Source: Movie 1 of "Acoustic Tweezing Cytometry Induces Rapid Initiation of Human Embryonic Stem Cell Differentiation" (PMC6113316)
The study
The authors attach lipid-shelled gas microbubbles, coated with RGD peptide that binds integrins, to cultured human embryonic stem cells (H9 or H1; line not stated for this movie). They apply ultrasound pulses intended to exert force on the cells through the bubbles, and test how the cells respond.

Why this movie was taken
It belongs to the basic description of the method. It is a single-panel, high-speed, bright-field view, with no fluorescent marker, of a few cells with attached microbubbles (mean radius 2.11 µm in the study; probably the small dark round dots, though nothing is labelled). The camera ran at 2000 frames per second; the printed clock runs from -1 s to +7 s, so the 401 movie frames are about 20 ms apart. Ultrasound (1 MHz) is pulsed once per second, coming from a transducer tilted at 45°. Pulse onset is not marked; time zero is probably the start of ultrasound. Pressure and scale are not given for this movie.

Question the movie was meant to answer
What, if anything, do the attached microbubbles and the cells do before, during and between ultrasound pulses?

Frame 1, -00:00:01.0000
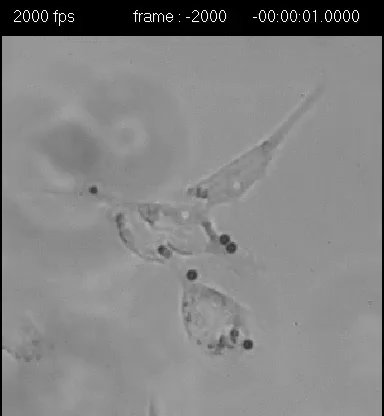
These human embryonic stem cells grip the substrate, and probably one another, through adhesion receptors coupled to a contractile actomyosin cortex. Integrins normally bind matrix outside the cell and connect through talin and vinculin to actin inside, so a pull on them reaches the cytoskeleton and can alter signalling. The RGD-coated microbubbles exploit that link: each should hold a patch of integrins on the cell surface, and its compressible gas core makes it respond to ultrasound far more strongly than the cell does. The experiment asks whether pulses displace the bubbles, and whether the cells yield, recoil or stay put.

One second before time zero, the cells are spread and apparently at rest. One is spindle-shaped with a long tapering process, its neighbour sends a thin process the opposite way, and a third is teardrop-shaped, shapes consistent with anchored cells under tension. Dense round bodies, probably microbubbles because gas scatters light strongly, sit on the thin process, as a touching pair at the middle cell's margin, and at both ends of the teardrop cell. Smaller granules inside the cells are probably vesicles or other organelles. A single frame cannot prove integrin attachment; how the bubbles move under force will test it.

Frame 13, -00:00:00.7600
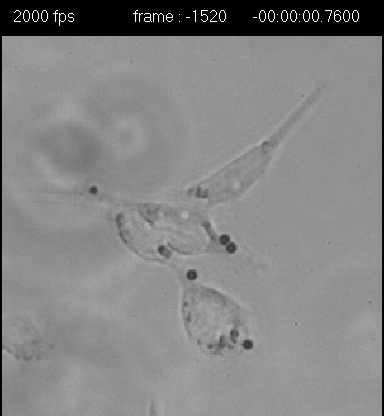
The cells and their bubbles hold still through this quarter-second before time zero, giving a resting baseline for judging later movement. The spindle cell's process, the middle cell's margin and the teardrop cell keep their outlines, as expected when actin turnover and migration reshape cells over seconds to minutes. The slightly crisper texture inside the cells comes from image compression, not from reorganised cytoplasm.

The bubbles' stillness is informative too. A free gas bubble of about 2 µm radius should rise in water at roughly 10 µm per second, so it would climb about 2 µm in this interval and begin to defocus. Instead, the bubble on the thin process, the touching pair and the two beside the teardrop cell keep their positions and focus. Something is probably holding them against buoyancy, which fits tethering to the cells, although it cannot distinguish integrin–RGD bonds from nonspecific sticking.

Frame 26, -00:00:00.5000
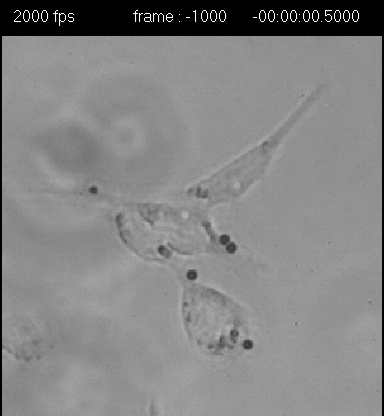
The cells and their bubbles stay at rest for another quarter-second, so half a second of baseline now shows no sign of a pulse acting on them. The spindle cell's process, the middle cell's margin and the teardrop cell keep their outlines. The bubble on the thin process, the touching pair and the two beside the teardrop cell hold their positions and focus.

The longer hold strengthens the case for restraint: a free bubble would by now have risen about 5 µm, more than its own diameter. That reasoning assumes open fluid above the cells; if the dish were inverted, buoyancy would press the bubbles against the cells. Thermal motion gives a second test that does not depend on which way up the dish is. A free bubble of the study's mean size should wander sideways by about 0.3 µm in half a second, roughly 8% of its diameter and somewhat less near a surface, yet these bubbles stay within about 2%. Something therefore holds them sideways as well, although stillness alone cannot tell integrin–RGD bonds from nonspecific sticking.

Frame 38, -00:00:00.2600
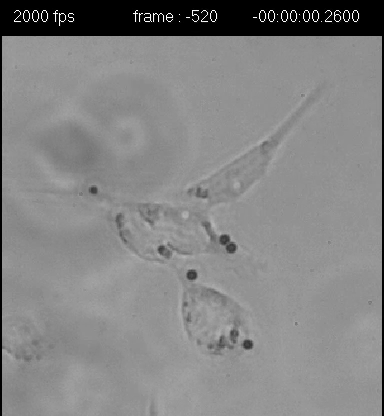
The cells and their bubbles remain at rest, extending the undisturbed baseline to about three-quarters of a second. The spindle cell's process, the middle cell's margin and the teardrop cell keep their outlines. The bubble on the thin process, the touching pair and the two beside the teardrop cell do not shift measurably, so any later displacement of even a fraction of a bubble's width should stand out as a response rather than spontaneous drift.

The bubbles also keep their size. A bare air bubble of this radius would be expected to dissolve within a fraction of a second, because surface tension squeezes its gas into solution. Persistence therefore fits the lipid shell lowering that tension and slowing gas loss, if these bodies are indeed bubbles. A stable gas core matters because it determines how strongly each bubble can respond to a pulse.

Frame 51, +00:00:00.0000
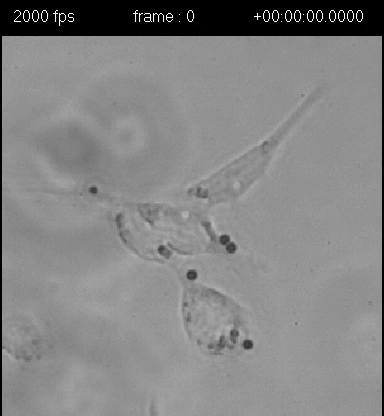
The cells and their bubbles reach time zero without a visible response, completing a full second of rest. The spindle cell, the middle cell and the teardrop cell keep their outlines, and every bubble keeps its place and size, including the touching pair at the middle cell's margin. Because pulses come once per second, this baseline covers a whole pulse period, which fits ultrasound not having started yet; a brief, fully reversible jolt between sampled frames cannot be excluded.

If a pulse starts now, its effects should separate by speed. Radiation force and attraction between neighbouring bubbles should act within milliseconds. The actin cortex, which in other adherent cells behaves as a viscoelastic material, would probably yield and recoil over tens of milliseconds to seconds. How far each bubble returns between pulses would therefore help distinguish elastic tethering from slippage, detachment or lasting deformation.

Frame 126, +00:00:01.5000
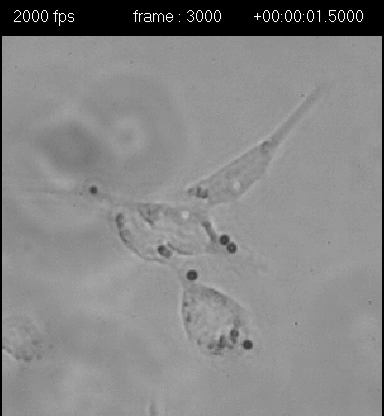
The bubbles are now pushed twice, and each time the tethers pull them back, which is the first mechanical response in the record. The bubble at the teardrop cell's neck has moved toward the cell body by 0.02 s, peaks at 0.04 s about 37% of its diameter away, then returns; the same happens after 1 s. It recovers 63% of the excursion in about 0.06 s and 90% in about 0.15 s, the fast-then-slow recoil expected of a viscoelastic link. The force probably lasts a few tens of milliseconds; related work used 50 ms pulses, with bubbles moving furthest at pulse end (PMC6450871).

The other bubbles answer differently. The outer bubble of the pair is drawn toward its partner, slightly at first and by roughly 13% of its diameter at the second pulse, as attraction between pulsating bubbles predicts. The bubble at the teardrop cell's far end moves about 6% inward at the second pulse, while the bubble on the process barely responds. All but the neck bubble also look 3–4% narrower after the first pulse, probably from slight gas loss, although a small focus change could contribute.

The teardrop cell yields too: its margin beside the neck bulges outward by about 2–3% of a bubble diameter during each push, then returns. All bubbles stay attached.

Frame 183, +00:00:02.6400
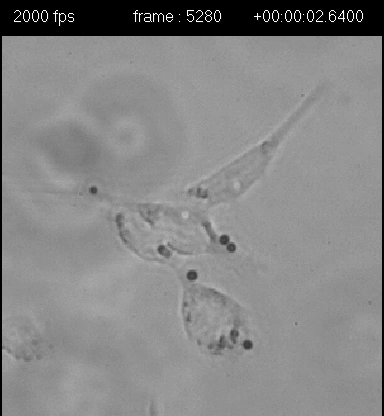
The third pulse, near 2 s, pushes the bubbles again, and the link at the teardrop cell's neck again recoils. The neck bubble moves about 36% of its diameter toward the cell body, peaking at 2.04 s. At 2.08 s it is still roughly a fifth of its diameter from its original place, and by 2.26 s it has returned to within about 8%. It settles about 3% short of where it began, so a little strain is left over from each push. Unrecovered displacement of this kind also builds up in human pluripotent stem cells in later work (PMC10590420).

The touching pair changes most. During the pulse the outer bubble is drawn so close that the two outlines overlap, and afterwards the bubbles rest about 4% of a diameter closer than before. The outer bubble also stays about 6% narrower, which suggests that strong oscillation against its partner drove some gas out; a change in focus could add to this. The bubbles do not merge.

The far-end bubble of the teardrop cell makes a small, reversible move inward, and the process bubble stays put. The cells keep their overall outlines, and no bubble is lost.

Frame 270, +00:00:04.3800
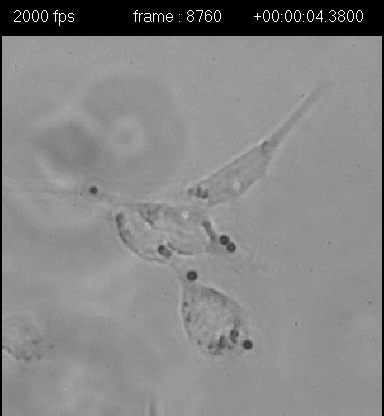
The pulses near 3 and 4 s drive two more push-and-recoil cycles, and the linkage responds in much the same way each time. The neck bubble moves 35–36% of its diameter toward the teardrop cell's body, peaking at 3.04 and 4.04 s, and recovers 63% within about 0.08 s. At 4.12 s it is still some 14% from its latest resting place. The push size barely changes, so the link is not obviously softening or tearing. Yet the resting place creeps, reaching about 4% of a diameter from the start before the 4 s pulse and more after it, which points to slow viscous strain in cortex or membrane, or to a few bonds slipping.

The touching pair settles a little further. After the 3 s pulse its bubbles rest about 3% of a diameter closer, nearly touching edge to edge, and the 4 s pulse leaves that spacing unchanged after another brief overlap. Lasting rearrangement has therefore largely stopped while the momentary attraction continues.

The teardrop cell's far-end bubble again moves 6–8% inward and recovers, whereas the process bubble does not move measurably. The cells neither retract nor bleb.

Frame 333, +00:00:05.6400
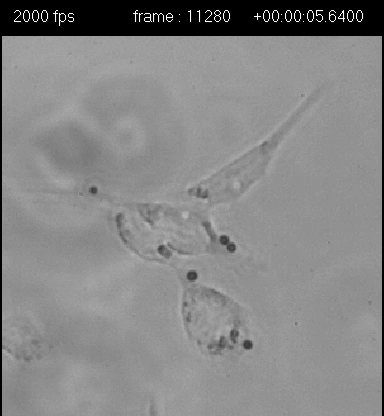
The sixth push, near 5 s, meets the same compliant but firm attachment. The neck bubble moves about 38% of its diameter toward the teardrop cell's body, peaks at 5.04 s, and recoils along the familiar fast-then-slow course, 90% of the recovery taking about a quarter of a second. Its resting place is now about 8% of a diameter from where it began, so strain keeps accumulating although each push is about as large as the last. Later work in pluripotent stem cells found the same combination, with growing residual displacement but steady movement per pulse (PMC10590420).

Repeated loading has not pulled any bubble off. One plausible reason is that each bubble engages many integrins: the load is shared, and bonds that break can re-form while neighbours hold. The touching pair snaps together and relaxes to the same spacing, and the bubbles keep the sizes they reached earlier, so the earlier shrinkage is not continuing at a noticeable rate.

The cells show no lasting change of outline. That does not rule out signalling: in other adherent cells, force on integrins can trigger signals within seconds, but contractile remodelling visible in bright field usually takes tens of seconds to minutes.

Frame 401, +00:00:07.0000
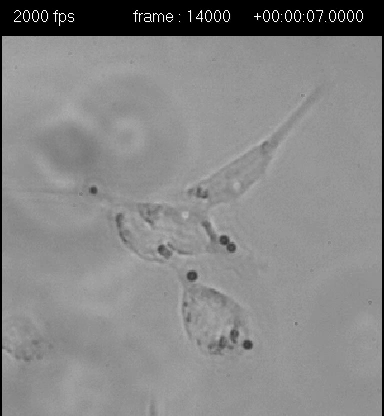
The cells end the record anchored and holding every bubble, after yielding to a seventh push near 6 s. The neck bubble moves about 34% of its diameter toward the teardrop cell's body, recovers most of that within about 0.3 s, and finishes about 10% of a diameter from its starting place. The far-end bubble and the touching pair also move and recover, while the smaller process bubble again stays still; it may feel less force because of its size, or be held more stiffly.

The bubbles do not all move the same way, so a single push along the beam cannot explain the pattern. Attraction between bubbles acts along the line joining them and can turn the net force (PMC10590420), and each tether adds its own direction of give.

The record therefore fits adhesion to a viscoelastic cell surface: a large elastic part that recoils, a slow viscous tail, and a small strain left behind. The teardrop cell's margin beside the neck again bulges slightly during the push and returns, so force does reach the cell. The movie cannot show whether integrins and actin, rather than membrane alone, carry it. Overall outlines are otherwise unchanged.

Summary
Stem cells anchor through integrins linked to actin, so a bubble bound to their surface should load that linkage when ultrasound pushes it. From -1 to 0 s, cells and bubbles rested. Then, once per second from just after 0 s to just after 6 s, the bubbles were displaced and recoiled. The bubble at the teardrop cell's neck moved toward the cell body seven times. It covered most of the distance by 0.02 s after each whole second and peaked at 0.04 s, 34–38% of its diameter away, or about 1.5 µm if it has the study's mean size. It recovered 63% in 0.06–0.08 s and 90% in about 0.15–0.3 s. This fits a viscoelastic tether, probably cortex plus membrane. The touching pair snapped closer at each pulse, the teardrop cell's far-end bubble moved less, and the small bubble on the process hardly moved. Every visible attached bubble stayed with its cell, although several looked smaller. The cells showed no lasting retraction or blebbing.

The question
The movie answers clearly. Before ultrasound, the bubbles hold still (frames 1–51). In frames 52–53, 102–103, 152–153, 202–203, 252–253, 302–303 and 352–353 they are displaced, then return over several frames until the next pulse; the one-second spacing ties this to ultrasound. Large bubble motion comes with very small cell motion: the teardrop cell's margin, two to three bubble diameters from the neck bubble, bulges outward by about 2% of a bubble diameter and follows the bubble back. Something therefore restores the bubbles and force reaches the cell, but the movie cannot show that integrins or actin carry it. Between pulses the cells keep their overall shapes (+1.5, +4.38 and +7 s).

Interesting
First, the neck bubble's resting place creeps toward the cell body through the series, to about 2% of its diameter after one pulse and 10% after seven, while each push stays about the same size. Later work on pluripotent stem cells reports the same pattern (PMC10590420). Slow cortical flow or slipping bonds could cause it. Confidence is good for the creep, low for its cause. Longer recordings of cells given latrunculin or blebbistatin, and bubbles bound through non-integrin ligands, would test it.

Second, neighbours matter. The pair's bubbles are drawn together until their outlines overlap, and they rest about 5% of a diameter closer after the pulses at 2 and 3 s. The outer one ends about 10% narrower, mostly in one step at 2 s. Attraction between oscillating bubbles and acoustically driven gas loss are likely, but a shift in focus could mimic part of the narrowing. Confidence is moderate. Comparing isolated and paired bubbles at several focal planes would help.

Third, strain in the teardrop cell seems local: its nearby margin moves with every pulse, whereas its interior moves less, close to the detection limit. Confidence is moderate because the margin shift is well below one pixel, though it repeats seven times. Tracking labelled actin and mitochondria during pulses would map how far deformation spreads.

